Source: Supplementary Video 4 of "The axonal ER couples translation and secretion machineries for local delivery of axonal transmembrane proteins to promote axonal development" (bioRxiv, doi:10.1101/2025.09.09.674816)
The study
The authors use cultured neurons, mainly from embryonic rat hippocampus, to ask how transmembrane proteins made in the axon leave the endoplasmic reticulum (ER) there and reach the plasma membrane. ER exit sites (ERES) are the places on the ER where cargo normally leaves, marked by COPII coat proteins such as SEC23A.

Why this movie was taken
It is part of the basic description of ERES components in the axon. A living axon carries GFP-SEC61β (magenta, ER membrane) and Halo-SEC23A (orange, ERES marker); overlap of the two can look pale or white. No drug treatment is stated, and neuron age is not given for this movie. Imaging was on a SoRa spinning-disk super-resolution microscope, per the methods at 1 s intervals for 2 min, at 37°C, then deconvolved. One main panel with a clock (scale bar 5 µm); later, blue and orange dashed boxes mark regions enlarged at right (scale bar 1 µm). The sequence appears to restart at 00:00 when the enlargements are shown.

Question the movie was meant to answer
Where is the SEC23A signal relative to the axonal ER, and how do the two behave over time?

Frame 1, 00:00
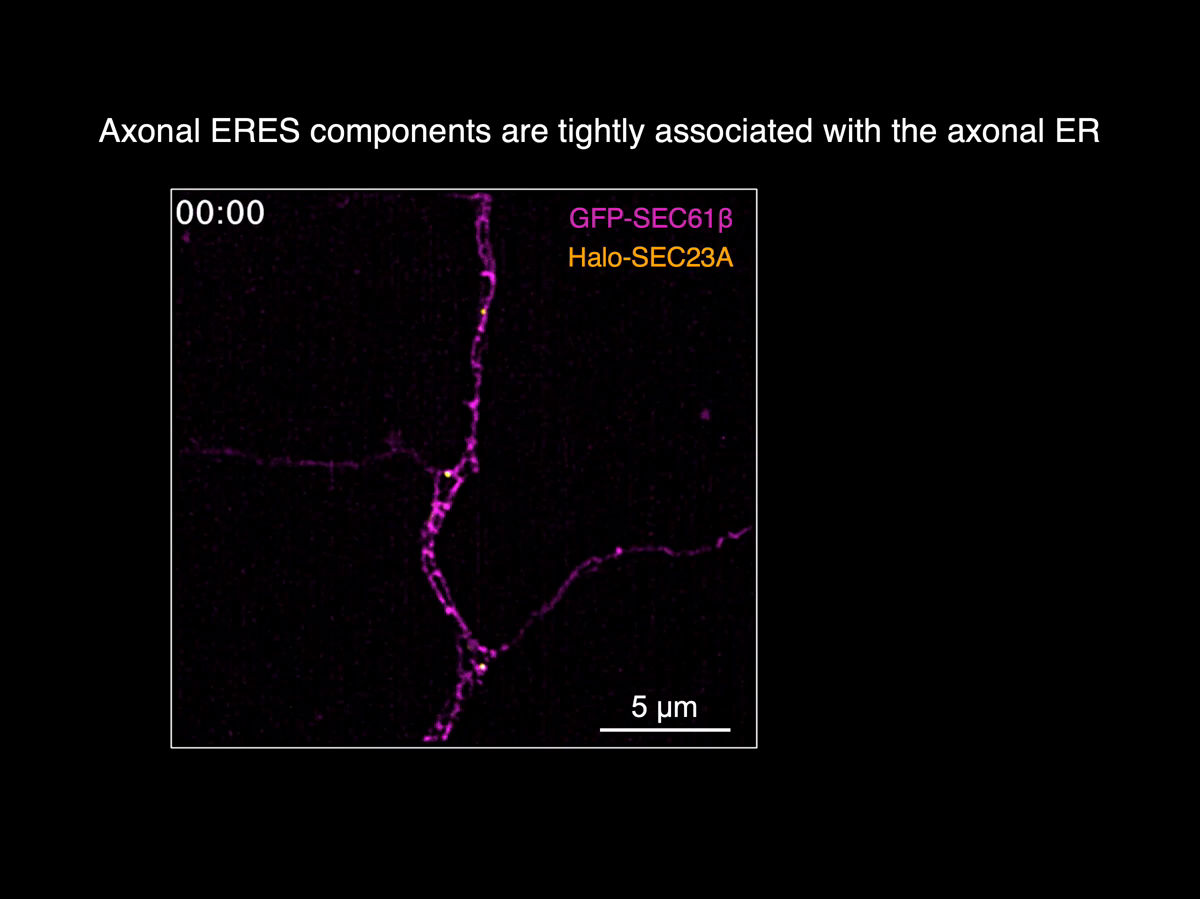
The axon's endoplasmic reticulum is a continuous membrane network of narrow tubules, labelled here by SEC61β, a translocon subunit that spreads through ER membrane when tagged. Proteins made on this membrane normally leave at ER exit sites, where SAR1-GTP recruits the inner coat, SEC23 with SEC24, from the cytosol; SEC24 selects cargo and SEC23 stimulates SAR1's GTPase. In most cells, exit sites are long-lived domains although individual coat molecules exchange within seconds. The movie asks whether the axon holds such domains on its own ER, and whether coat and membrane stay together as the tubules move.

At the start, the ER runs unbroken through most of the main shaft. In the wider stretch between the two junctions it splits into roughly parallel tubules joined by cross-links, like a ladder, while the thin side processes carry a fainter, apparently single tubule. SEC23A is concentrated in only three clear puncta: one along the narrow shaft and one near each junction, all on or right beside ER. The junctions probably offer more ER membrane, but three sites cannot establish a preference. A single frame shows proximity within the resolution limit, not stable attachment or active cargo export.

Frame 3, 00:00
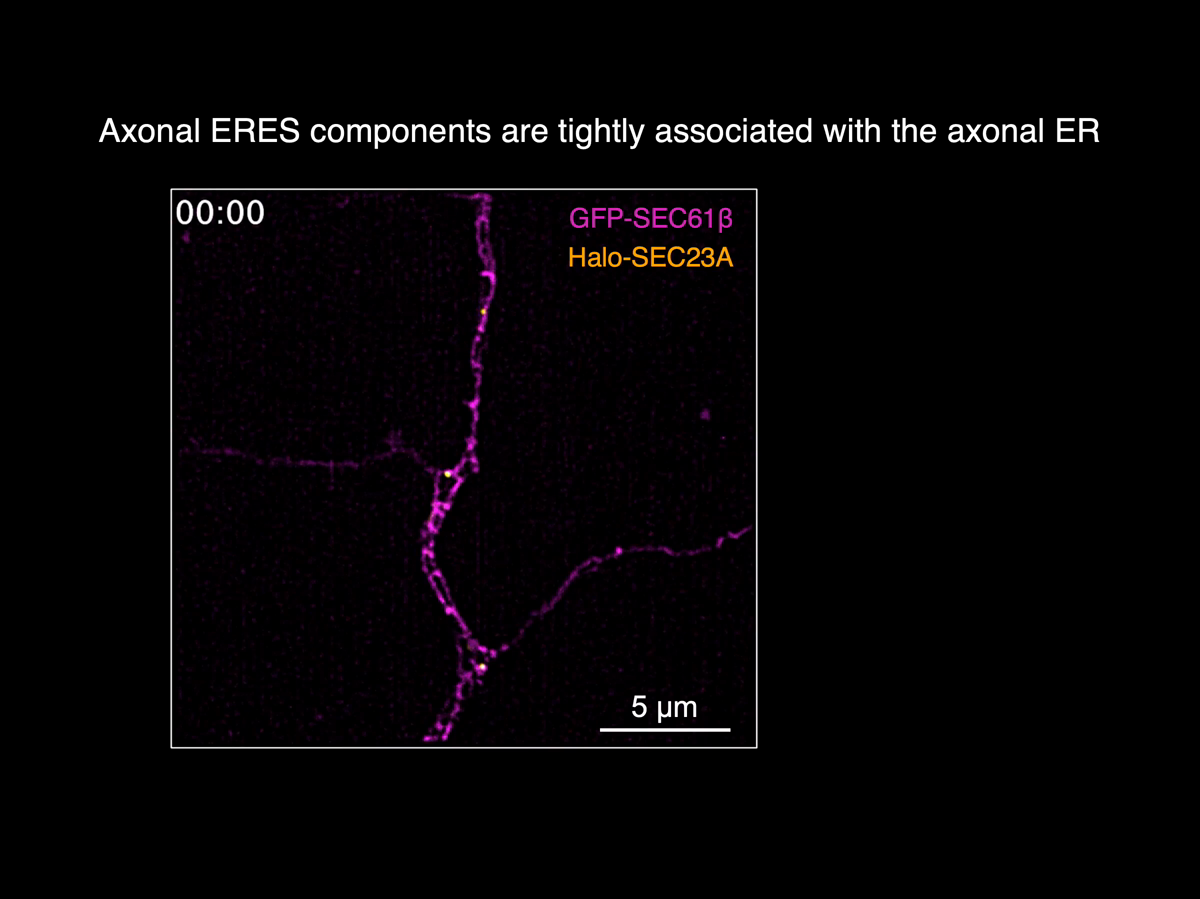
The axon's ER and its exit sites show no change here. The clock still reads 00:00 and every tubule, cross-link and SEC23A punctum is where it was, so this is the same moment held rather than a stretch of stable behaviour. It cannot yet tell us whether the coat stays on the membrane.

Looking more closely at the same instant, the SEC23A punctum at the upper junction sits where the faint tubule of the side process meets the ladder-like ER of the shaft, and the one higher up lies on a thin stretch of ER rather than on its brightest part. SEC23A therefore does not simply follow the amount of SEC61β-labelled membrane, as expected if coat gathers at specialised domains. Whether these domains persist and move with their tubules needs later time points.

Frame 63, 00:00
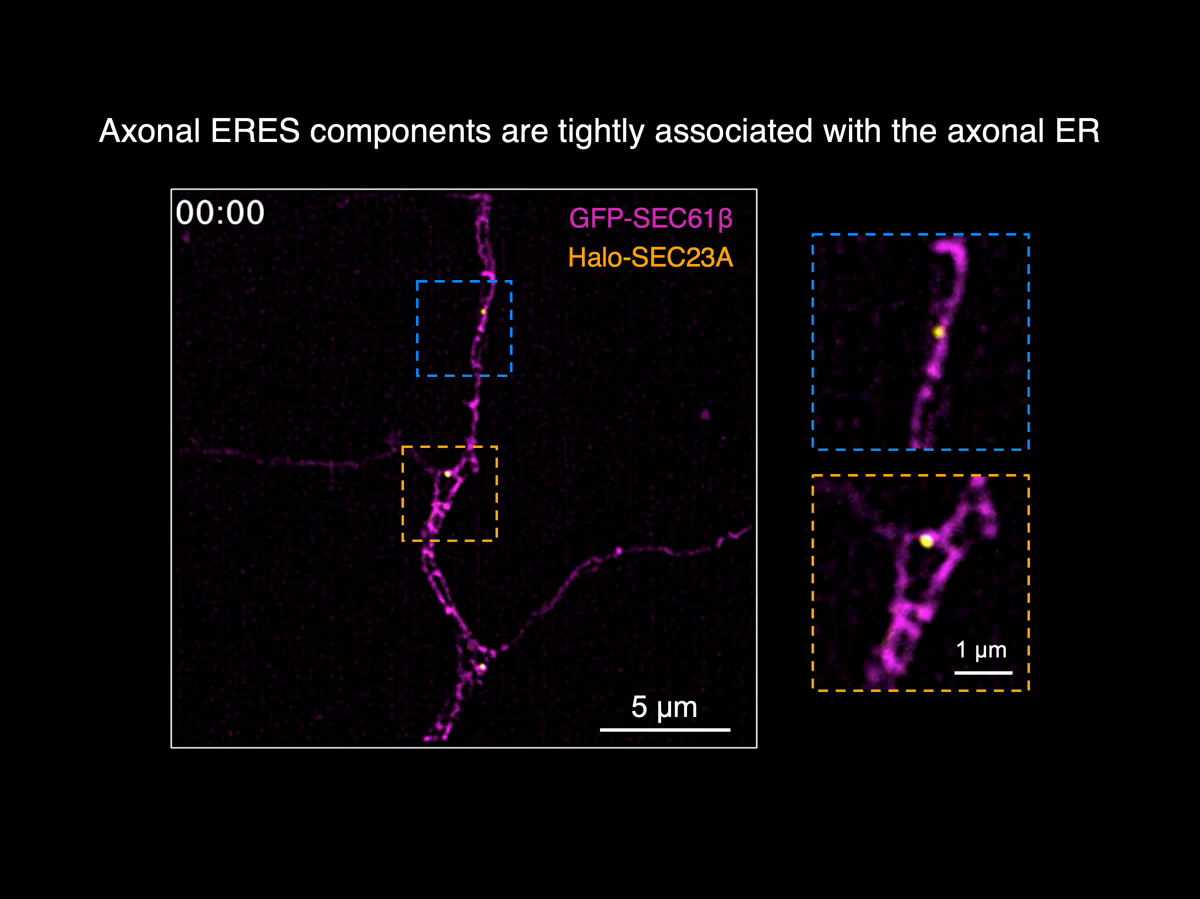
The axon is still at 00:00, so nothing has moved. The enlargements only resolve the same instant more finely, and they place SEC23A at the surface of ER tubules. On the narrow shaft, the coat punctum lies along one edge of a thin, beaded tubule. At the upper junction, it touches the inner edge of a short tubule closing the top of an ER loop. That refines my earlier placement: it is just beside the point where the side process's faint tubule joins, rather than exactly on it.

Both puncta are about 0.2 µm across at half height, close to the resolution limit, so each could be one compact exit site or a few unresolved COPII buds. An edge position fits a coat assembling on the cytosolic face of the membrane, though a small registration offset between channels could mimic it. A detached coated carrier lying against the ER would look the same, and only movement over time can help separate these.

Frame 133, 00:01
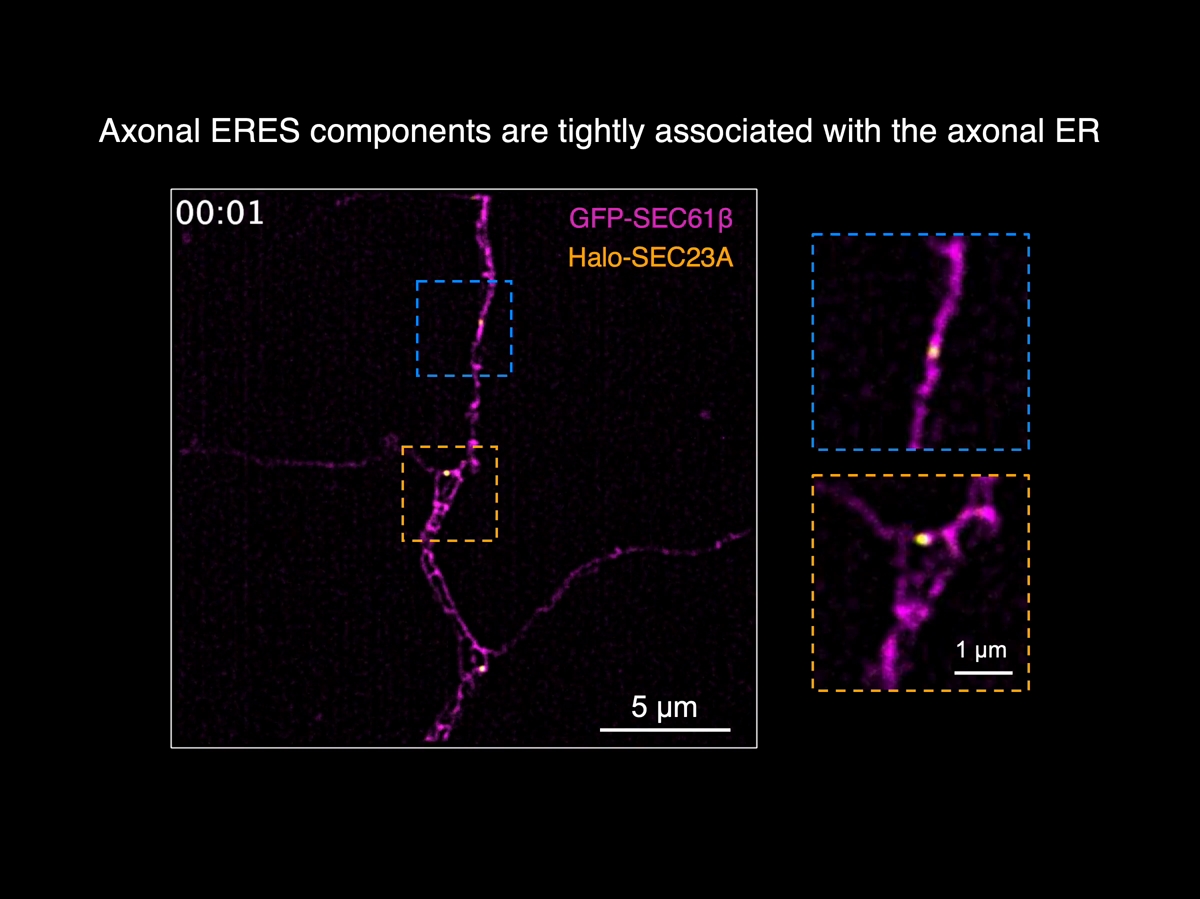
The axon's ER reshapes within one to two seconds, and all three SEC23A puncta remain on or against it; the enlargements here already show 00:02, one second ahead of the clock. At the upper junction, the ladder's rungs and rails rearrange, the lower loop is still open at 00:01 but narrows to a single strand by 00:02, and the side process's tubule shows more clearly up to the shaft. The coat punctum there shifts only about 0.1 µm and now sits in line with the tubule, so this exit site probably persists while the membrane around it remodels.

On the narrow shaft, the punctum steps about 0.4 µm closer to the junction in the first second and then holds, still on the tubule. If it is the same punctum, that speed fits motor-driven movement, but one step cannot tell an ER domain carried by its sliding tubule from a carrier travelling beside it.

Both enlarged puncta now overlap ER more fully, so the edge positions I noted earlier were not fixed. A constant registration offset alone would not explain that, though movement between channel exposures could.

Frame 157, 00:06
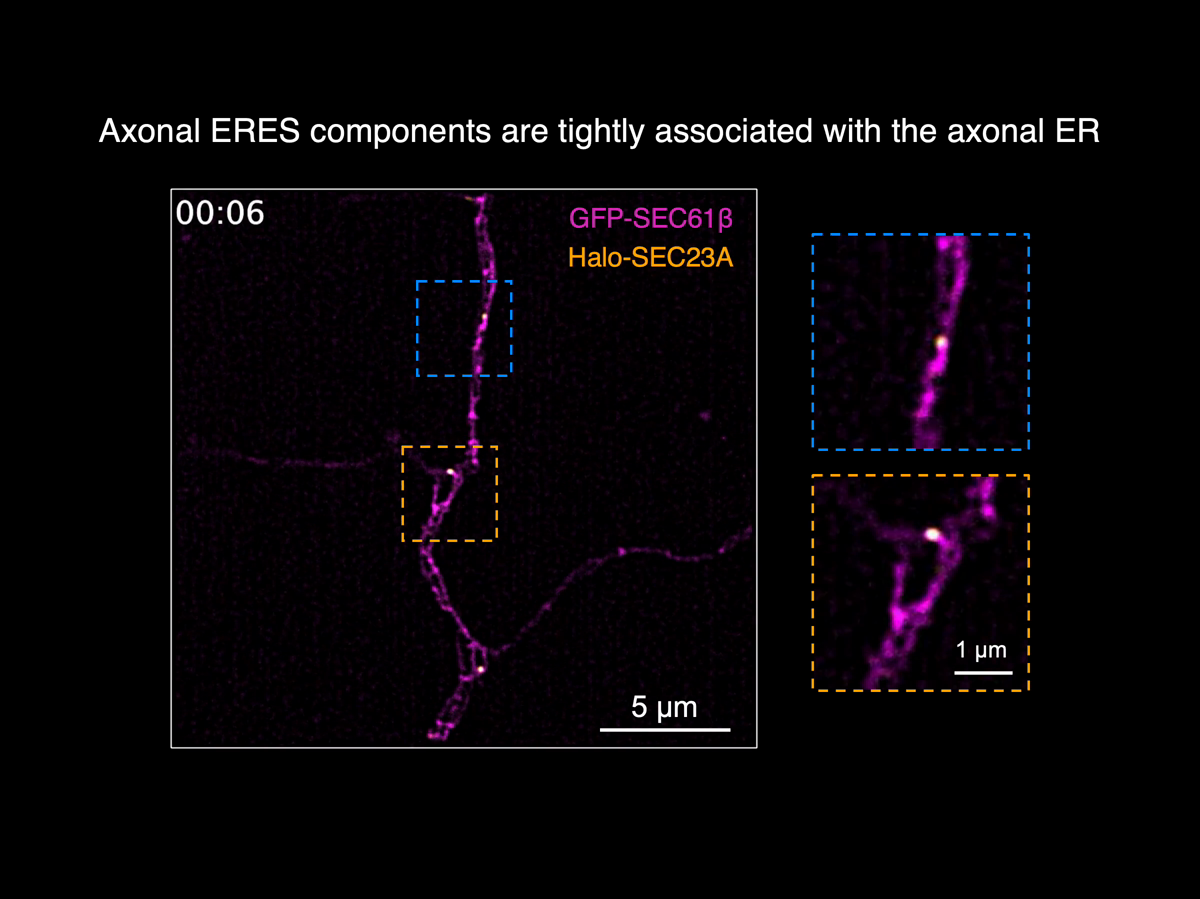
The axon's exit sites stay with the ER while it is remodelled, and their motion so far is local rather than sustained transport. On the narrow shaft, the SEC23A punctum drifts about 0.7 µm away from the upper junction by 00:05, then returns about 0.5 µm within a second, always over ER. This reversal weakens my motor-driven reading of the first step as directed travel. A coat domain on a sliding or flexing tubule fits better, although a carrier pulled by opposing motors could also go back and forth. The ER just beyond this punctum now resolves into two strands.

At the upper junction, the inner cross-links disappear and the mesh opens into one triangular loop, probably through tubule sliding, fusion or loss, or movement out of focus. The coat punctum shifts only about 0.2 µm and stays at the loop's top corner, so the site outlasts its surrounding ER arrangement. The lower-junction punctum barely moves. Neither persistence nor overlap shows cargo leaving.

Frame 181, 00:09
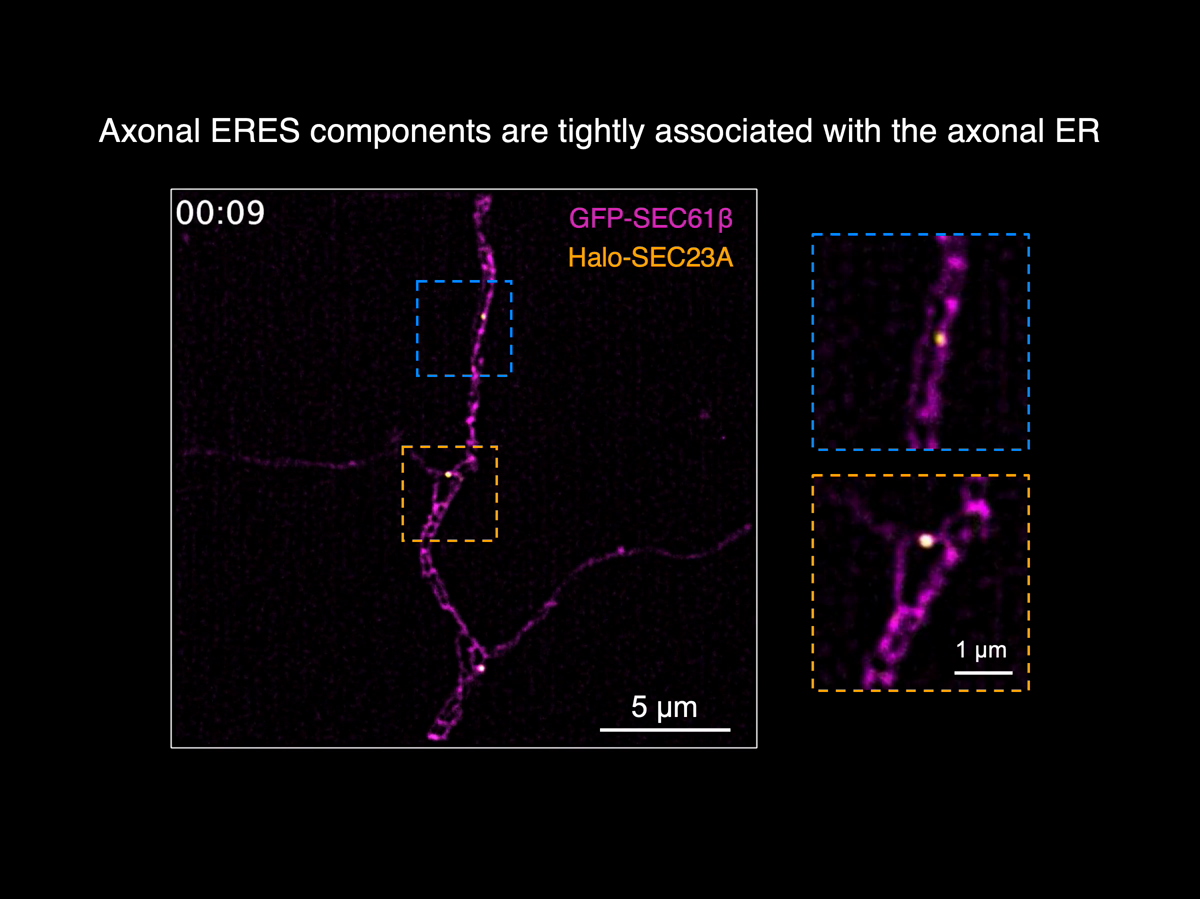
The axon's exit sites stay confined while the ER around them keeps rearranging, which strengthens the view that SEC23A marks persistent domains on this membrane. On the narrow shaft, the punctum moves about 0.2 µm toward the upper junction by 00:08, then returns to near its 00:06 position. The ER beside it meanwhile goes from one thick strand to two separable ones, with the coat on one of them near where they converge. These strands may have been there all along, pressed too close together to resolve.

At the upper junction, the triangular loop persists and small meshes become clearer below it. The SEC23A punctum shifts only about 0.15 µm, staying on the tubule at the loop's top even as SEC61β beside it becomes faint. Coat intensity therefore does not follow local ER signal. The lower-junction site is essentially still. No punctum visibly splits or leaves, though small carriers or coat turnover could go undetected.

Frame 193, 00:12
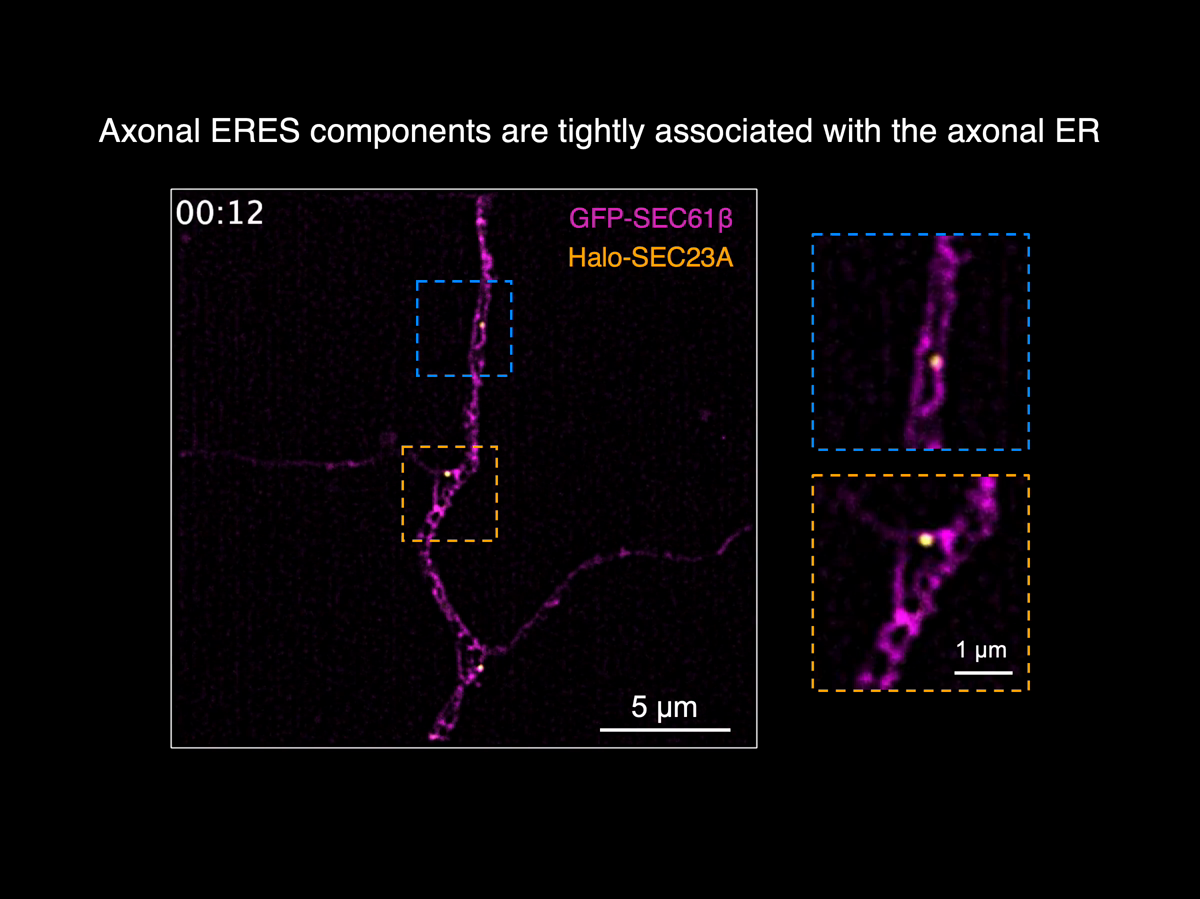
The axon's exit site on the narrow shaft pauses and then steps, while the ER around it repeatedly closes up and opens. The SEC23A punctum holds its place until 00:11, then moves about 0.4 µm toward the upper junction in roughly a second. The two ER strands beside it become hard to separate by 00:11, then part into a narrow loop just beyond the coat, which sits on one arm near the loop's top. Such quick changes fit two tubules sliding or zipping together, perhaps along microtubules, and carrying the coat domain with them; actual fusion is not resolved.

At the upper junction the coat barely moves, yet SEC61β becomes concentrated in a node right beside it and small meshes replace the clean right edge of the triangular loop. SEC61β directly under the coat weakens relative to SEC23A, so membrane seems to redistribute around a fixed site, though a focus shift could contribute. The lower-junction site stays put.

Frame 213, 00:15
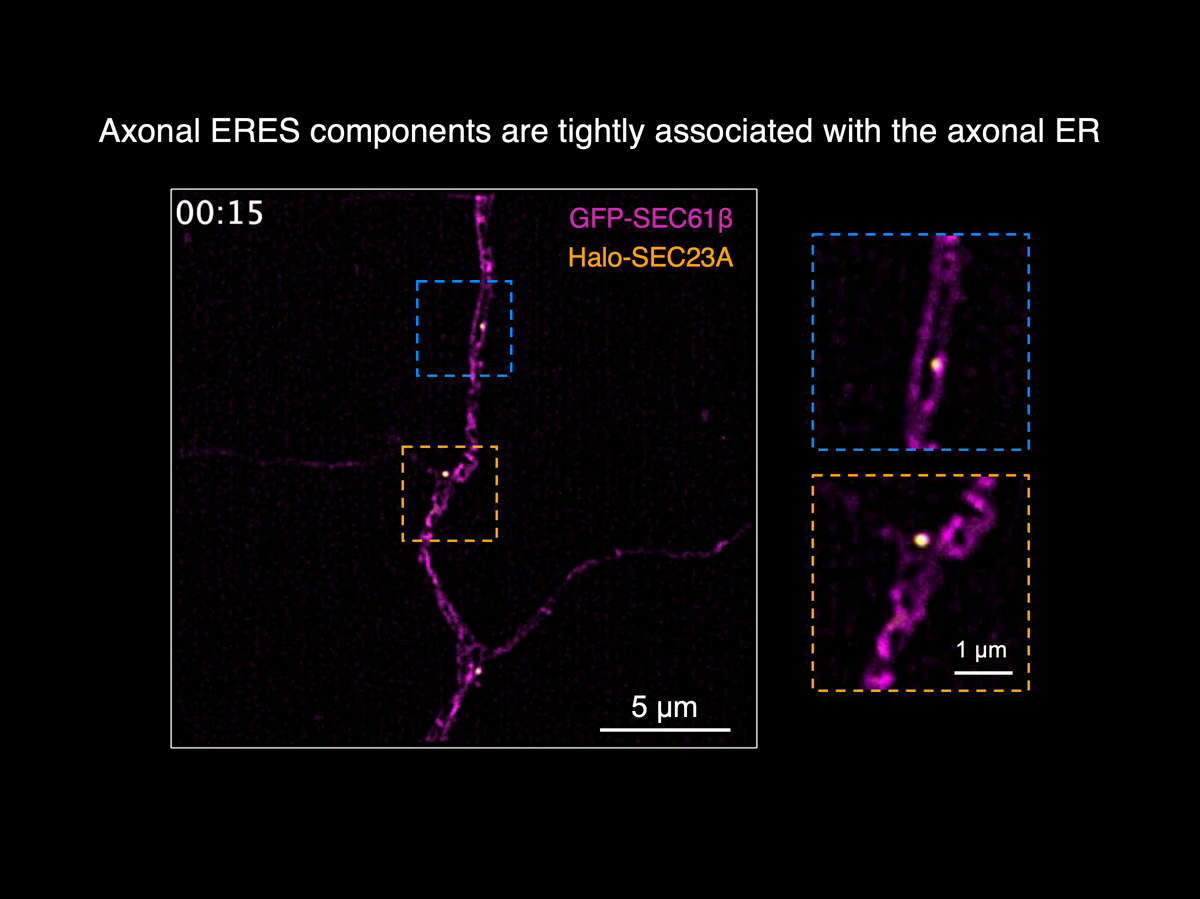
The axon's ER pulls away from one exit site without taking the coat with it, the hardest test of their association so far. At the upper junction, the SEC61β-rich node beside the SEC23A punctum is drawn into a closed ring within the shaft by 00:15, leaving a dim gap, while the side process's tubule also fades. The coat shifts only about 0.1 µm and stays compact on faint ER. A thin tubule probably still holds it, since a narrow tubule carries little SEC61β and one slightly out of focus looks dimmer still; brief detachment cannot be excluded. The site may be anchored by something other than the bulk network, perhaps the cytoskeleton.

On the narrow shaft, the two ER strands stay apart over a longer stretch, and the coat remains on the same, more beaded one, moving less than 0.1 µm. This favours a domain belonging to one tubule over a carrier lying between them. The lower-junction site is the more mobile of the three here, shifting about 0.2 µm while staying on membrane.

